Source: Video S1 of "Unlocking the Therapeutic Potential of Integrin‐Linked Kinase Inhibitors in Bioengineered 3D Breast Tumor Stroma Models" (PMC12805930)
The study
The authors build dense collagen tumoroids, a central mass of human breast cancer cells inside a stromal compartment, and test what an ILK inhibitor (ILKI, OSU-T315) does to tumor and stroma.

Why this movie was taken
It follows oxygen in MDA-MB-231 tumoroids with a primary breast stroma (mesenchymal stromal cells plus HUVECs). Top row: three untreated control wells; bottom row: three wells labelled ILKI (protocol: 10 µM for 48 h from day 18, then washed). Each disc is a well of a 24-well plate with an oxygen sensor foil, imaged by luminescence. Pseudocolor is O2 as % air saturation, from 0 (dark blue) to 100 (dark red); it is not a cell stain. The series covers 24 h, with hourly readings according to the methods; no clock or scale bar is shown.

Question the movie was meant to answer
How does oxygen change over time and space in these tumoroids, and does it differ between control and ILKI-treated wells?

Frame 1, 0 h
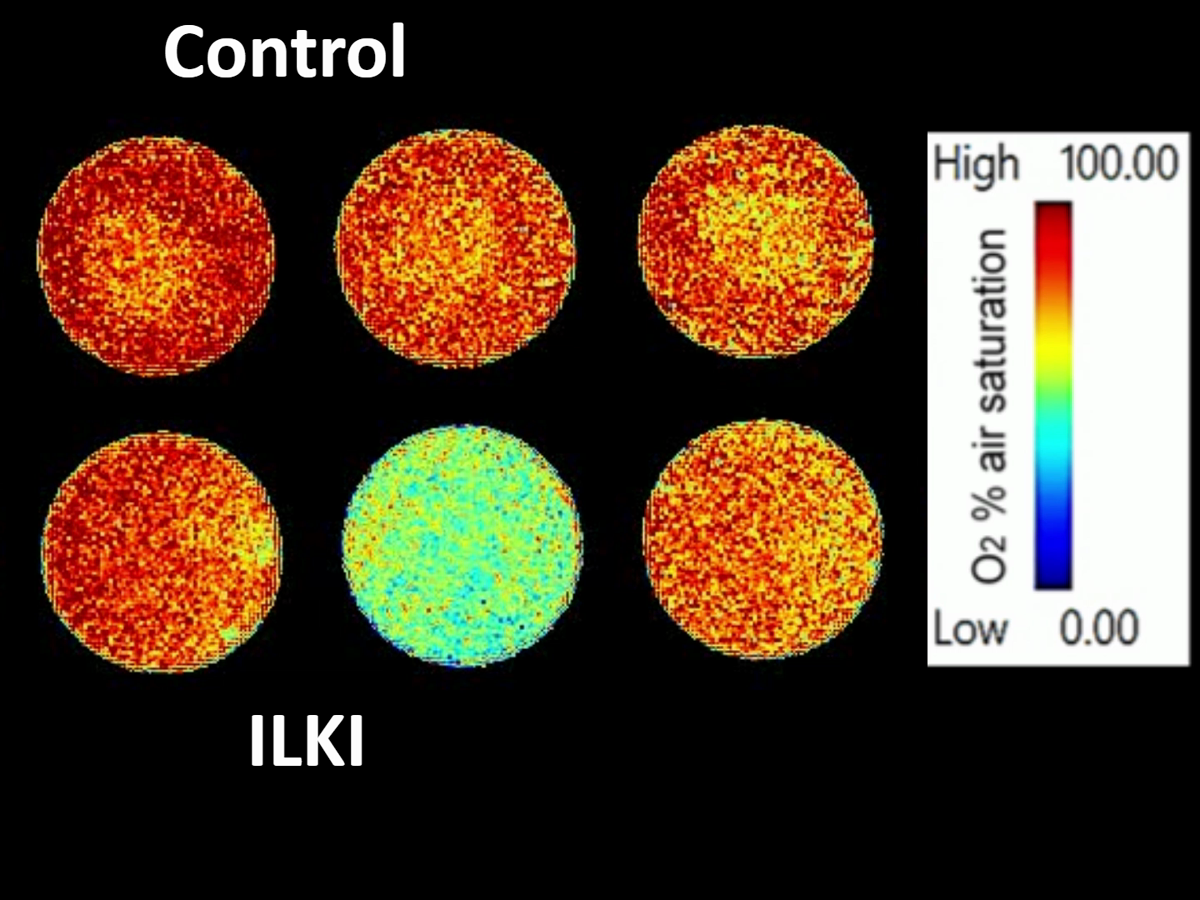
Each well holds a tumoroid: MDA-MB-231 breast cancer cells packed in dense collagen, surrounded by a stroma of mesenchymal stromal cells and HUVECs. In closely related tumoroids the stroma fills the well, the cancer mass sits within it, and the construct rests on the oxygen foil under 1 mL of medium (PMC12801187). With no perfused blood supply, oxygen must diffuse down from the medium while mitochondria consume it on the way, so the foil probably samples the face farthest from supply. Low oxygen can mean more living cells, faster respiration per cell or slower delivery. ILK links integrins to actin and supports adhesion and survival signalling; blocking it could change cell number, metabolism or matrix organisation.

At the start, five of the six wells are still well oxygenated, probably because recent handling left the medium near air equilibrium. Respiration already shows in the controls: each has a broad, roughly central dip, to about 75–80% air saturation in two wells and just above 70% in the third, within a surround near 85–95%. Among the ILKI wells, the first has its dip against the wall, perhaps from an off-centre cell mass, and the third is only mildly lower on one side. The middle one sits near 50% almost throughout. Stronger consumption could explain that, but so could a foil or calibration offset, so no treatment effect can be read yet.

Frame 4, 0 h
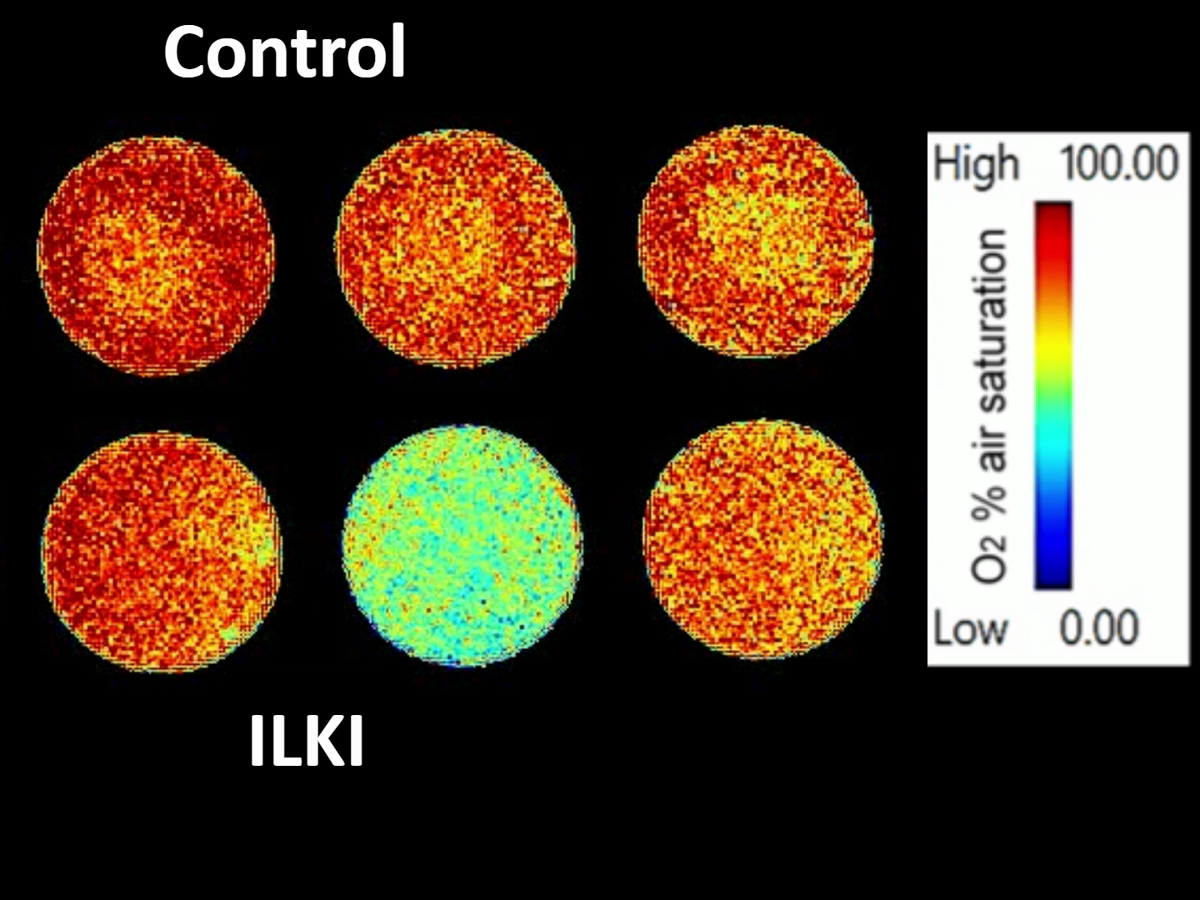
The tumoroids show no change in oxygen over this interval: the control wells keep their roughly central dips, and the ILKI wells keep the wall-side dip, the mild one-sided lowering and the uniformly low middle well. Even the fine speckle repeats, so this is the same reading held on screen rather than a second measurement. The stillness therefore doesn't show that respiration and diffusion have reached balance, and it can't separate real consumption from a sensor offset in the low ILKI well. The next new reading will be more telling: if the cells are respiring faster than oxygen can diffuse in, the existing dips should deepen and spread, whereas a fixed offset alone would leave the low well's reading largely where it is.

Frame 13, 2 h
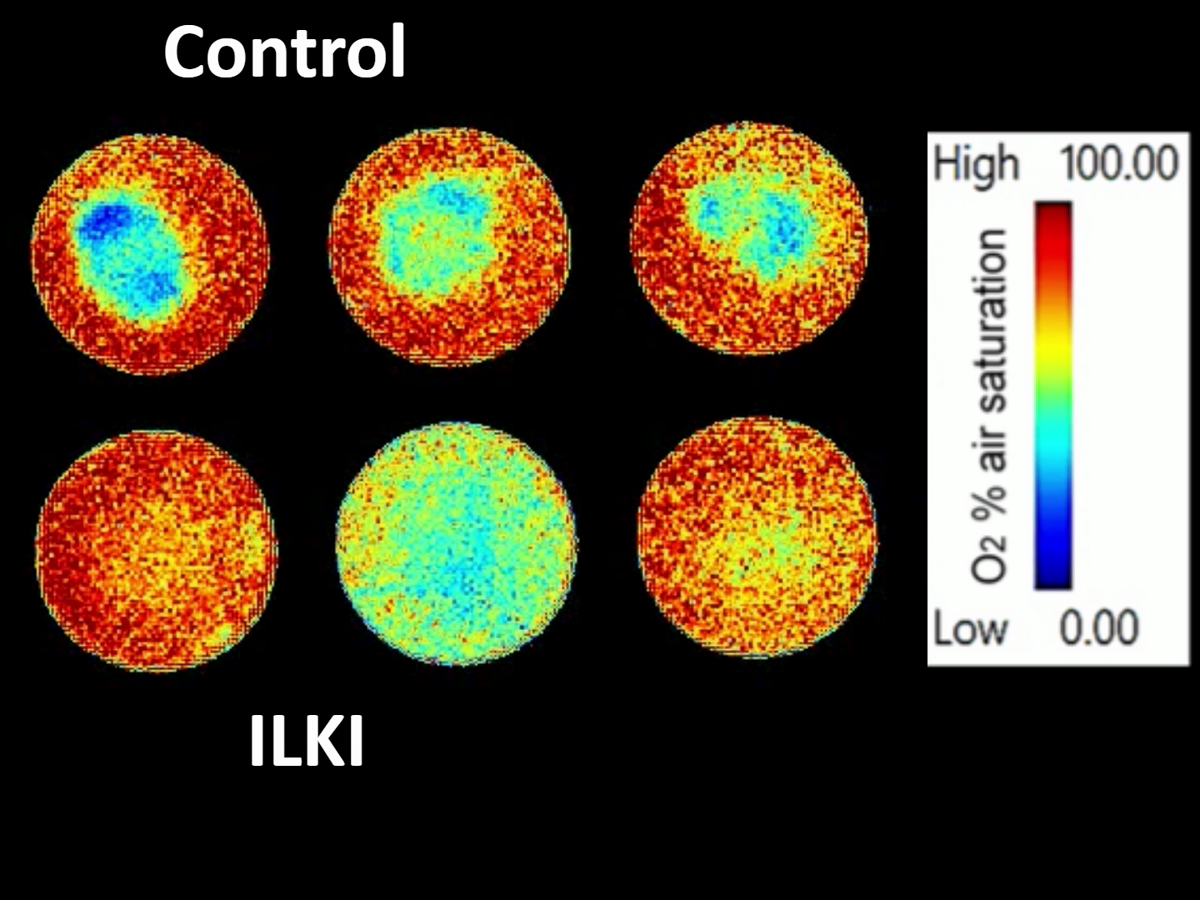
Cells in the control tumoroids are now using oxygen faster than diffusion can replace it. All three central dips have deepened to roughly 35–50% air saturation, with lower foci inside them: near 20% and 30% at opposite ends of the first control's dip, one near 35% in the second, and two near 35–40% in the third. The dips have sharpened rather than spread. Oxygen can diffuse millimetres in 2 h, so steep edges beside a well-oxygenated surround point to a localised, sustained sink. Each dip spans about half the well's width, roughly what is expected of the cancer mass, which is cast at 96-well size inside a 24-well stroma in related tumoroids (PMC11985085). The stroma around it, still near 80–90%, must draw oxygen down much less. The foci probably mark denser or more active cell clusters, or tissue closer to the foil.

The ILKI tumoroids draw down less. The first develops only a faint central dip, near 75%, and the third one near 65%, consistent with fewer living cells or lower respiration per cell. The first well's new central dip makes an off-centre cell mass a weaker explanation for its wall-side patch. In the middle well the rim has risen slightly while the centre has fallen from nearly 50% to about 40%, so its cells are respiring too, though an offset remains possible.

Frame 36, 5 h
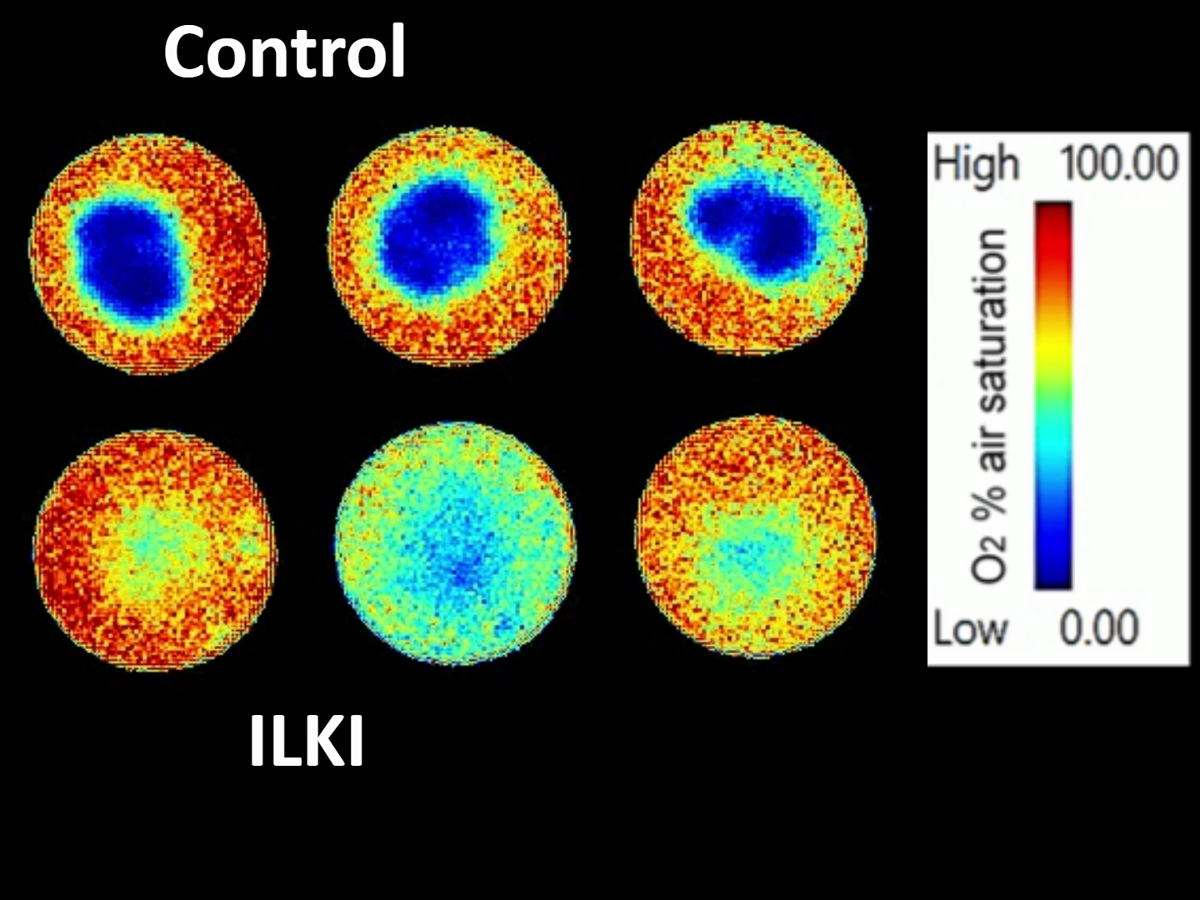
The control tumoroids have drawn their centres down to near-anoxia, roughly 2–4% air saturation. The low foci deepened first, to about 4–18% by 3 h, then the tissue between them followed, leaving one low zone per well by 5 h, still faintly divided in the third. Its half-depth outline has barely moved since 2 h, which supports a fixed, cell-dense sink. The surrounding stroma is losing oxygen too, by about 6 points in the first well and 10–13 in the others, and most on the third control's side nearest its sink, where it falls from the high 70s to the mid-50s. Mammalian respiration falls to half its maximum only near 0.05–0.1 kPa oxygen, under 1% air saturation (PMC7072730), so cells can empty their surroundings almost completely. Delivery now probably limits consumption in the most depleted layers, and HIF signalling may be rising, though neither is measured.

The ILKI tumoroids are still respiring, but more slowly: the outer two wells' centres reach only about 55% and 40–45%, with shallow, diffuse edges. Fewer living cells or reduced respiration per cell could explain this, as could a sink farther from the foil. The middle well's centre drops to just under 30%, confirming active consumption there, although its low rim leaves an additional offset possible.

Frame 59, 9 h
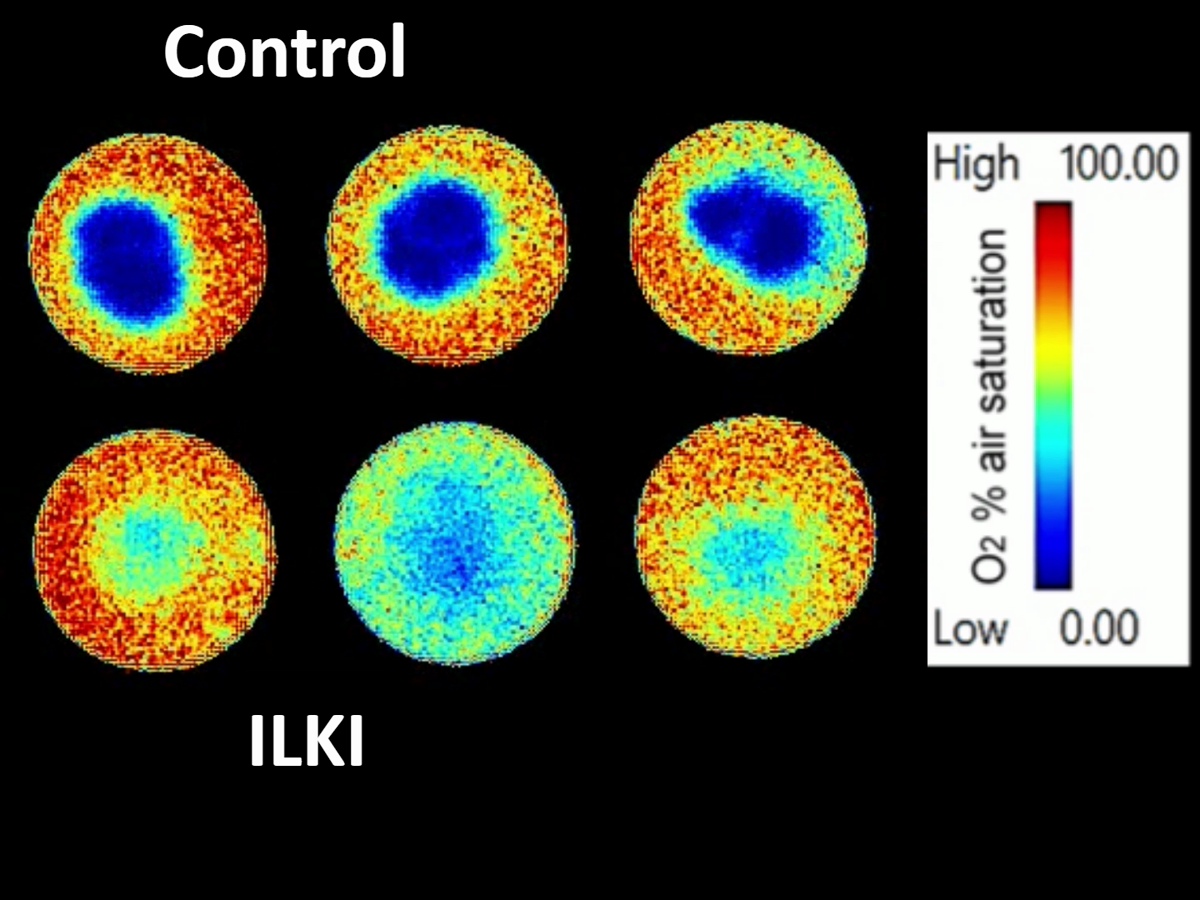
The control tumoroids are approaching a diffusion-limited balance. Their centres fall only a little further, to roughly 1–3% air saturation, and the last slightly less depleted patches between the foci fill in. With almost no oxygen left to remove at the foil, further uptake there is set mainly by how fast oxygen arrives. The steep borders hardly move, so inward diffusion nearly matches consumption. The surrounding stroma still loses a few points in all three wells, much more slowly than before 5 h. It stays lowest on the third control's near side, now about 50%, probably because the sink lies closer to that wall.

The ILKI tumoroids keep respiring but draw oxygen down more slowly than before: the outer centres reach about 42% and 35%, and the middle one about 25% over a wider area. Their living cells still form localised central sinks, so the treatment hasn't abolished respiration. The slow decline could be a weak sink settling toward a higher plateau, or respiration partly recovering after drug washout; oxygen alone can't distinguish these, or cell loss from lower respiration per cell.

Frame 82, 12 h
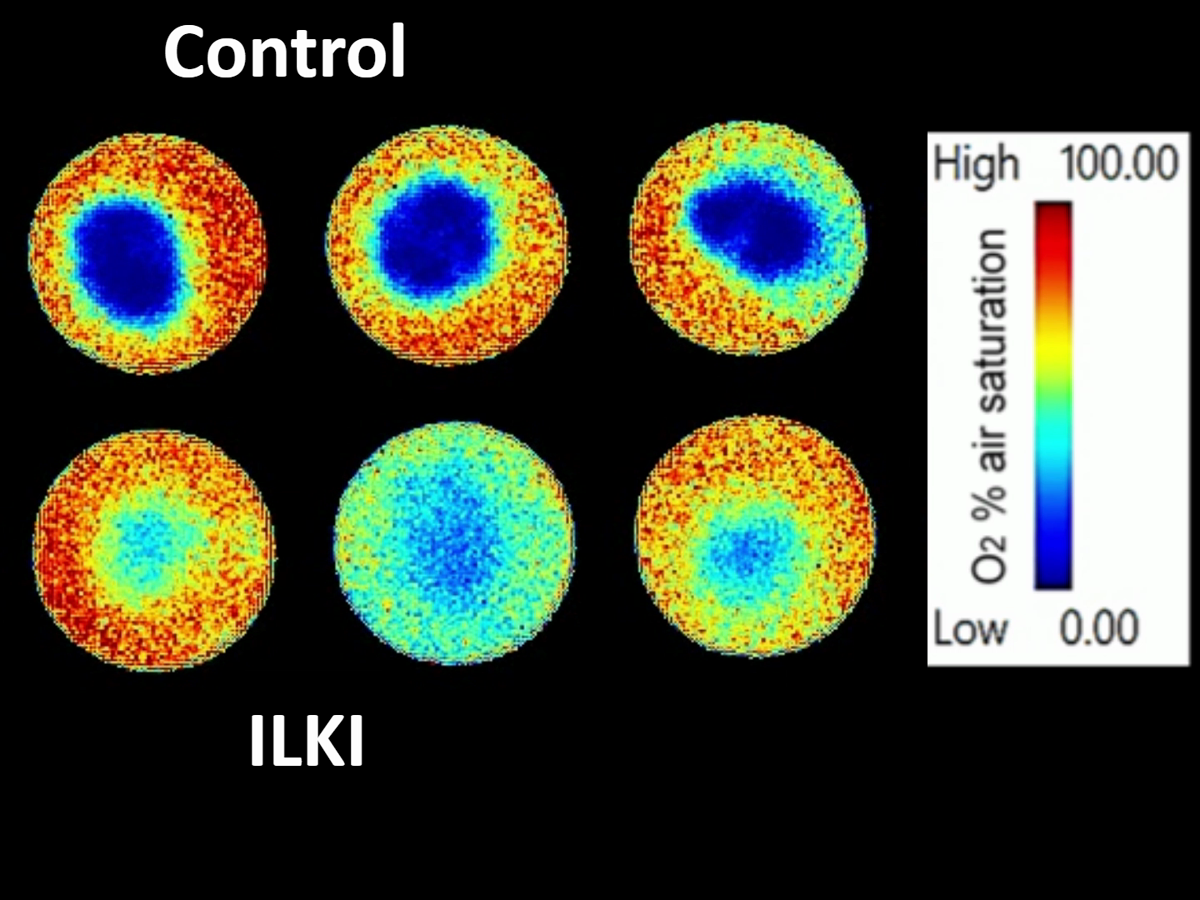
The control tumoroids are now close to a steady oxygen balance. Their centres stay around 1–3% air saturation with nearly fixed borders, the third well's faint division between foci fills in further, and the surrounding stroma loses only a point or two. This sink has to be maintained: if many cells had died or stopped respiring, oxygen would diffuse back in. Enough cells therefore remain active, probably with most uptake at the better-supplied edge and upper face, although the map can't show whether the innermost cells are healthy.

The ILKI tumoroids no longer behave alike. The middle centre levels off near 25%, while the first slips to about 38% and the third falls to about 30%, both more slowly than before 9 h. The middle well's stall favours a weak sink reaching its plateau over a general recovery of respiration, but the continuing falls in the other two leave slow recovery possible. At these readings oxygen should not limit mitochondria near the foil, so lower demand probably sets the level. Because the controls are close to zero, the oxygen gap may understate the difference in respiratory capacity.

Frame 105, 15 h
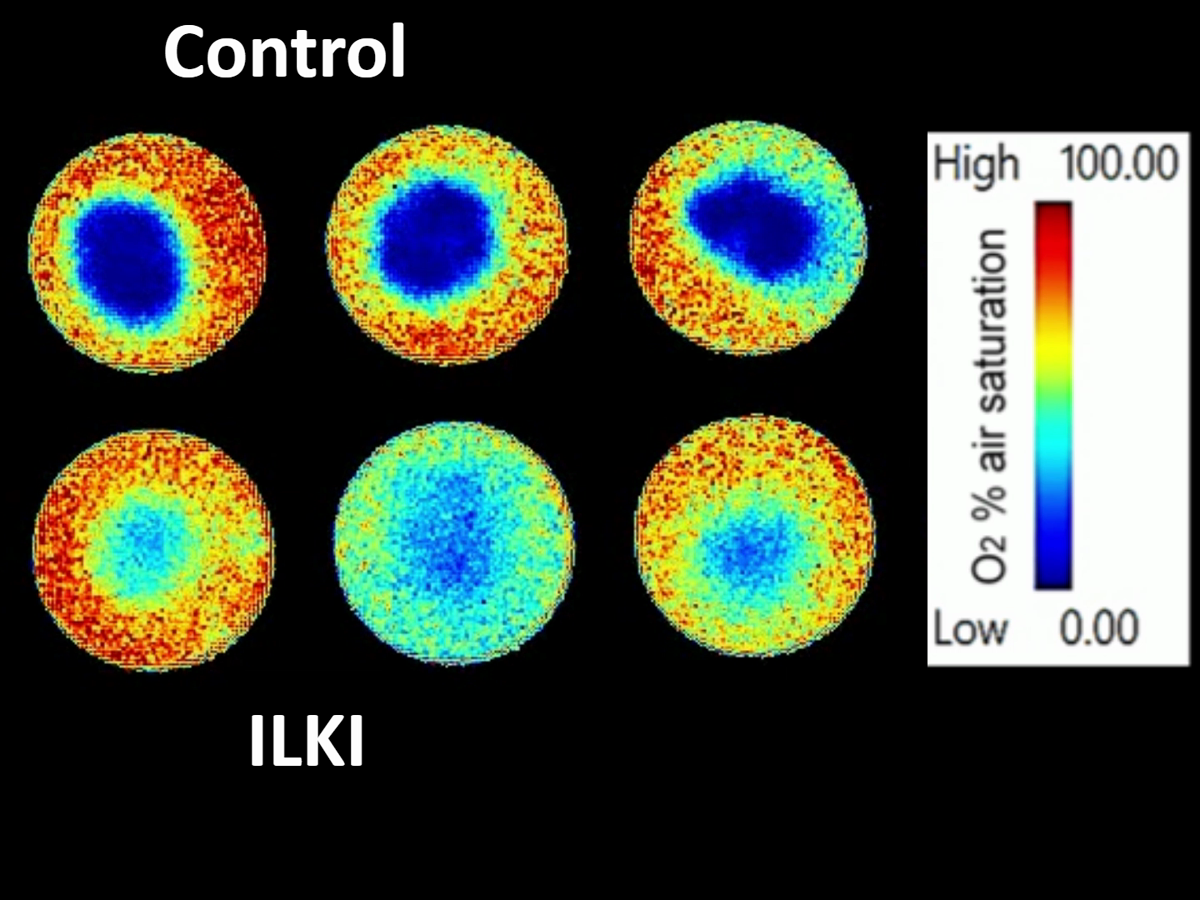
The control tumoroids hold their centres at about 1–3% air saturation for another three hours, but the tissue around them is not perfectly steady: the surrounding stroma loses another 1.5–3 points in every control, and the low zone's outer margin creeps outward slightly. Near zero, rising demand in the centre would be hidden, so the surround is the better guide. It allows a small further rise in uptake rather than strictly steady demand.

The ILKI tumoroids still drift slowly downward. The first centre slips to about 34% and the third to 26–27%, while the middle well stays near 25%. These falls of 3–4 points exceed the scatter of the averaged readings. Oxygen should equilibrate across a few millimetres of medium within a few hours, so a decline this late is hard to explain by a constant weak sink alone, and slowly rising respiration is somewhat more plausible than I suggested at 12 h. But the surrounds of treated and control wells fall by a similar 1–3 points, so part of the trend may be shared, through slow cell growth, slow equilibration or sensor drift, rather than recovery from the drug. Even so, the treated tumoroids remain far from the controls' near-anoxia.

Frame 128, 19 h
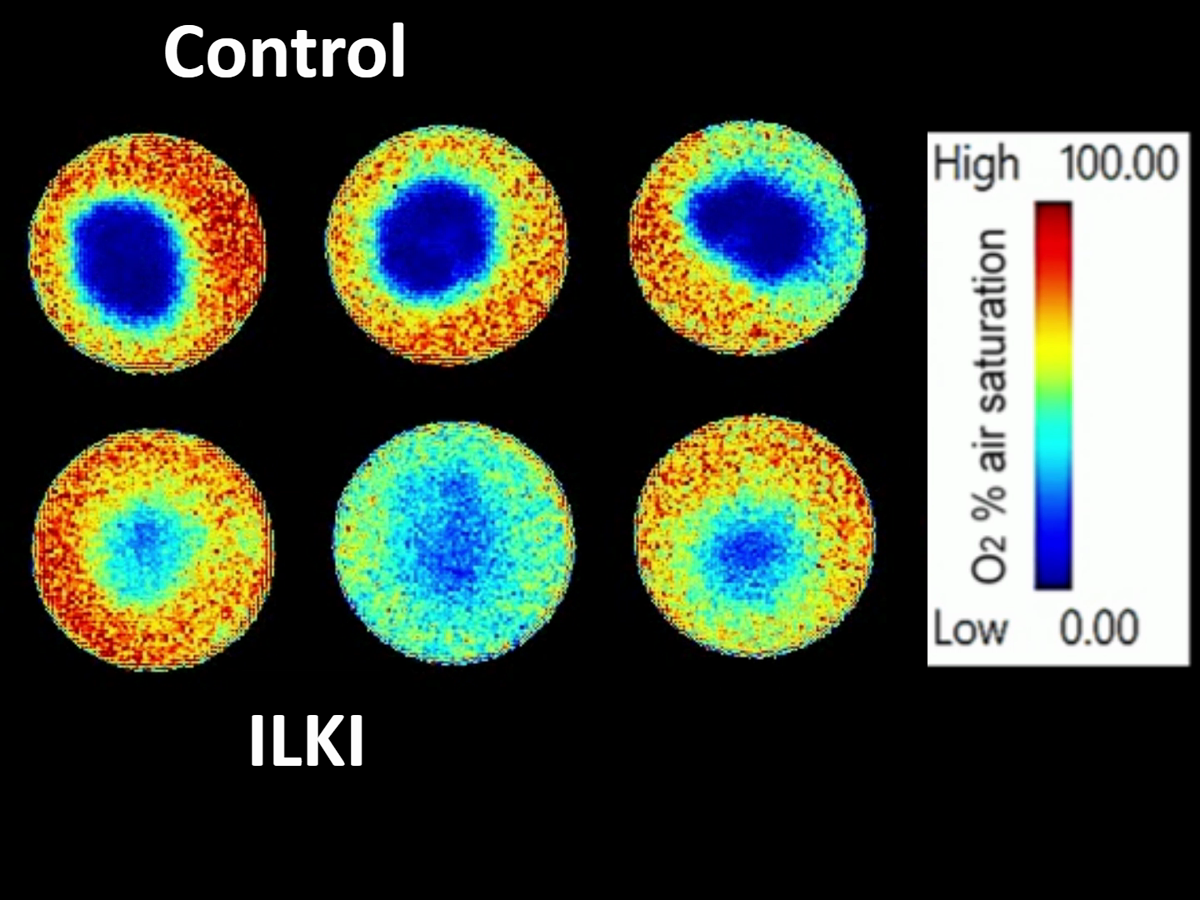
The ILKI tumoroids keep strengthening as oxygen sinks, most where the cell mass sits. The third well's centre falls from 26–27% to about 21% air saturation and the first's from about 34% to 30%, while their surrounds drop only about 1.5 points. A uniform sensor shift should have lowered the whole well equally, so drift alone now looks less likely than at 15 h. The surviving cells are probably consuming more, through recovering respiration or some regrowth. Tissue compacting toward the foil could deepen the dip too, although the dips keep about the same width. The middle well slips only from about 25% to 23%, so its sink is strengthening much less.

The control tumoroids keep their centres at about 0.5–2.5%, with nearly unchanged borders. Their stroma also loses another 1–2 points, as in the treated wells, so some slow change is common to both groups. The narrowing gap at the centre comes from the treated tissue, not from failing controls. Near zero, however, the control centres can't reveal further increases in respiratory capacity.

